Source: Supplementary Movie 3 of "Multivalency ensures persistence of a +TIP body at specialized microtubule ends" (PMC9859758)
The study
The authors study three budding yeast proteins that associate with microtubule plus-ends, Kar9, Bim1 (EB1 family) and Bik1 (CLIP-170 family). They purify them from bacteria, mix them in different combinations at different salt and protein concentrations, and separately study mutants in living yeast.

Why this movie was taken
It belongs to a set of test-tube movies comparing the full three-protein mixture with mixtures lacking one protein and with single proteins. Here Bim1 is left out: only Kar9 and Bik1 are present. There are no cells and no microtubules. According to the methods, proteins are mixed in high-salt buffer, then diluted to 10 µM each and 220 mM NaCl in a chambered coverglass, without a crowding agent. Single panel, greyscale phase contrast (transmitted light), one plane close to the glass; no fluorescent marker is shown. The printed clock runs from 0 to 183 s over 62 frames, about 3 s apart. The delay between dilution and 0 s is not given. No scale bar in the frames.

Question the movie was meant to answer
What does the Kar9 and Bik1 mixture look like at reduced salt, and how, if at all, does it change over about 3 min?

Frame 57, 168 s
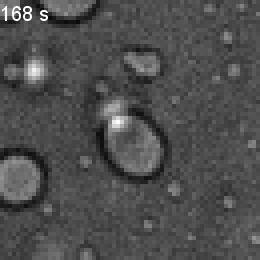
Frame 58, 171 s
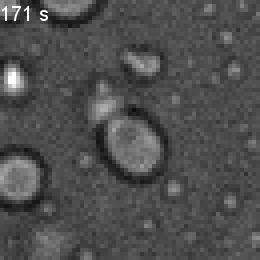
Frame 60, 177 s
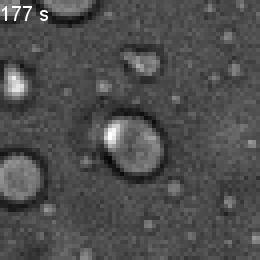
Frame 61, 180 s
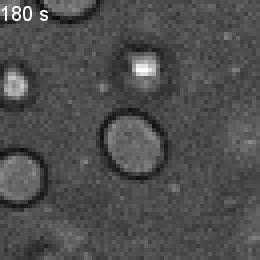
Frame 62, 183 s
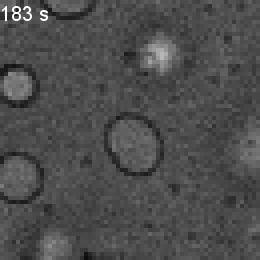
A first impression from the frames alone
A landing caught in progress: two-lobed signal becomes a round, sharp-rimmed droplet within about 12 s. Seen: the second suspended condensate lies beside the speck at 168 s, merges optically with it at 171 s, is bright and lopsided at 177 s, rounder and dimmer at 180 s, and an even disc with a sharp dark rim at 183 s. At 183 s it is still brighter than the older left-hand droplet in the same focus. Inference: it touched down and may have absorbed or engulfed the speck, rounding in seconds, far faster than the joined pair. That would mean small or fresh material flows quickly and that size, age or pinning slows the large pair. Part of the brightness change at 183 s is a focus shift, since other specks turn dark.

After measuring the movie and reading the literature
Landing droplet overlaps a speck; fast rounding unsupported
In one event, a small drifting Kar9–Bik1 droplet comes to rest by a speck near the glass, and its apparent change from two-lobed to round is best explained by the speck overlapping a nearly round droplet, followed by a focus shift, so it is not evidence of fast-flowing material.

First, what cannot be tested: this is one event at the end of a movie without a second Kar9+Bik1 recording, and in the last frame the speck's place lies on the droplet's dark rim. Whether the speck is eventually absorbed cannot be read.

A small bright droplet drifts in, reaches a speck that has been present since the start, and stays there for the last five frames. The first reader saw a two-lobed signal become a round, sharp-rimmed droplet and suggested absorption and rounding within seconds. The sequence is visible, but the change of shape is probably mostly not the droplet's own.

The movie is a fourfold enlargement; the speck is about four true pixels across and the droplet seven or eight. Subtracting the earlier image of the speck lowers the aspect ratio in 4 of 4 frames, for example from 1.50 to 1.17 at 174 s, into the 1.01-1.28 range of suspended droplets. The fitted speck has at least its usual strength at 174 and 177 s, 1.35 and 1.20, while the same template at six other places round the droplet never exceeds 0.53 in those frames. At 171 s this test is not specific and at 180 s it is weak, so the claim rests on 2 of 4 frames. Against it, adding a spot improved the fit at some wrong positions, one speck-free droplet gave a false spot of strength 0.91, the freely fitted lobe sits 0.6-0.9 pixels off the speck's median, and an injection control was insensitive. Some real elongation on arrival remains possible.

Between 180 and 183 s focus passes through contrast reversal: fixed specks go from +15 to -16. The new droplet halves in brightness and gains a thin rim. An older settled droplet dimmed equally, 81 to 43, in one earlier focus step.

Coming to rest is well supported; contact with the glass is inferred. Rapid flow is unsupported. The single large pair relaxes with a time constant of 93-150 s depending on the window; linear size scaling would give 50-80 s here, so size alone would not yield ten (inference). A comparable landing in Movie 2 stays lopsided for over 60 s, though in another mixture.

The paper reports Kar9+Bik1 relaxation in hundreds of seconds, shows this movie only to 120 s and plots no Kar9+Bik1 fusion time. Settling, sticking to glass and size-proportional fusion are known for other condensates. Conclusion: an ordinary arrival whose rounding is largely overlap and focus.

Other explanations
1. Absorption of the speck and relaxation in about 10 s (reader). For: lobe weaker at 180 s, gone at 183 s. Against: full strength at 174 and 177 s; loss coincides with contrast reversal. The one large pair relaxes with a time constant of 93-150 s depending on the window at radius about 1.5 µm; linear scaling gives 50-80 s at 0.85 µm, so small size alone would not give 10 s (inference). Likelihood 0.07.
2. Covered or engulfed after 177 s. The decisive test, a dark spot at the speck during contrast reversal, cannot be made: the speck's place falls on the dark rim at 183 s, the last frame. Rim radius 3.7-4.3 px all round. Likelihood 0.1.
3. Droplet elongated on arrival, rounding while settling. For: residual aspect ratio 1.22 to 1.05, raw values above the simulation. Against: suspended droplets scatter 1.01-1.28; motion within the exposure. Likelihood 0.2 as a contributor.
4. Visitor that later drifts off. Movie ends; likelihood 0.1.

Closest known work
Nearest: PMC8514506 (opened, passages): condensate droplets fall under gravity, fuse and settle on a coverslip; fusion time proportional to radius from 0.8 to 8 µm. Same ordinary settling and size rule; other proteins.
PMC9859758 (source, opened): slow Kar9+Bik1 relaxation and fusion time against radius; this landing is not analysed.
PMC8924231 (opened, passages): simulations where small droplets fuse before ageing and large ones arrest, the reader's size/age idea; no landing.
PMC11145189 (opened, passages): condensates adhere to and spread on glass.
PMC11782662 (opened, passages): Bik1 condensates alone; no landing in passages read.
PMC11788481 (abstract only): arrested coalescence.
Left as new: nothing established; only an undescribed single landing in this movie.

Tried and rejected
Bounding-blob shapes: crop cut the body. Two wrong reference-speck positions in a check, replaced in checks. Injecting the speck into larger suspended droplets: insensitive. AIC gain as sole evidence for the speck: rejected after a check showed gains at wrong positions; specific strength used instead. Dark speck within the final disc: uninformative, on the rim. Single pair time constant of 149 s: depends on the window, replaced by 93-150 s; outlines near focus reversal and at 177 s were faulty.

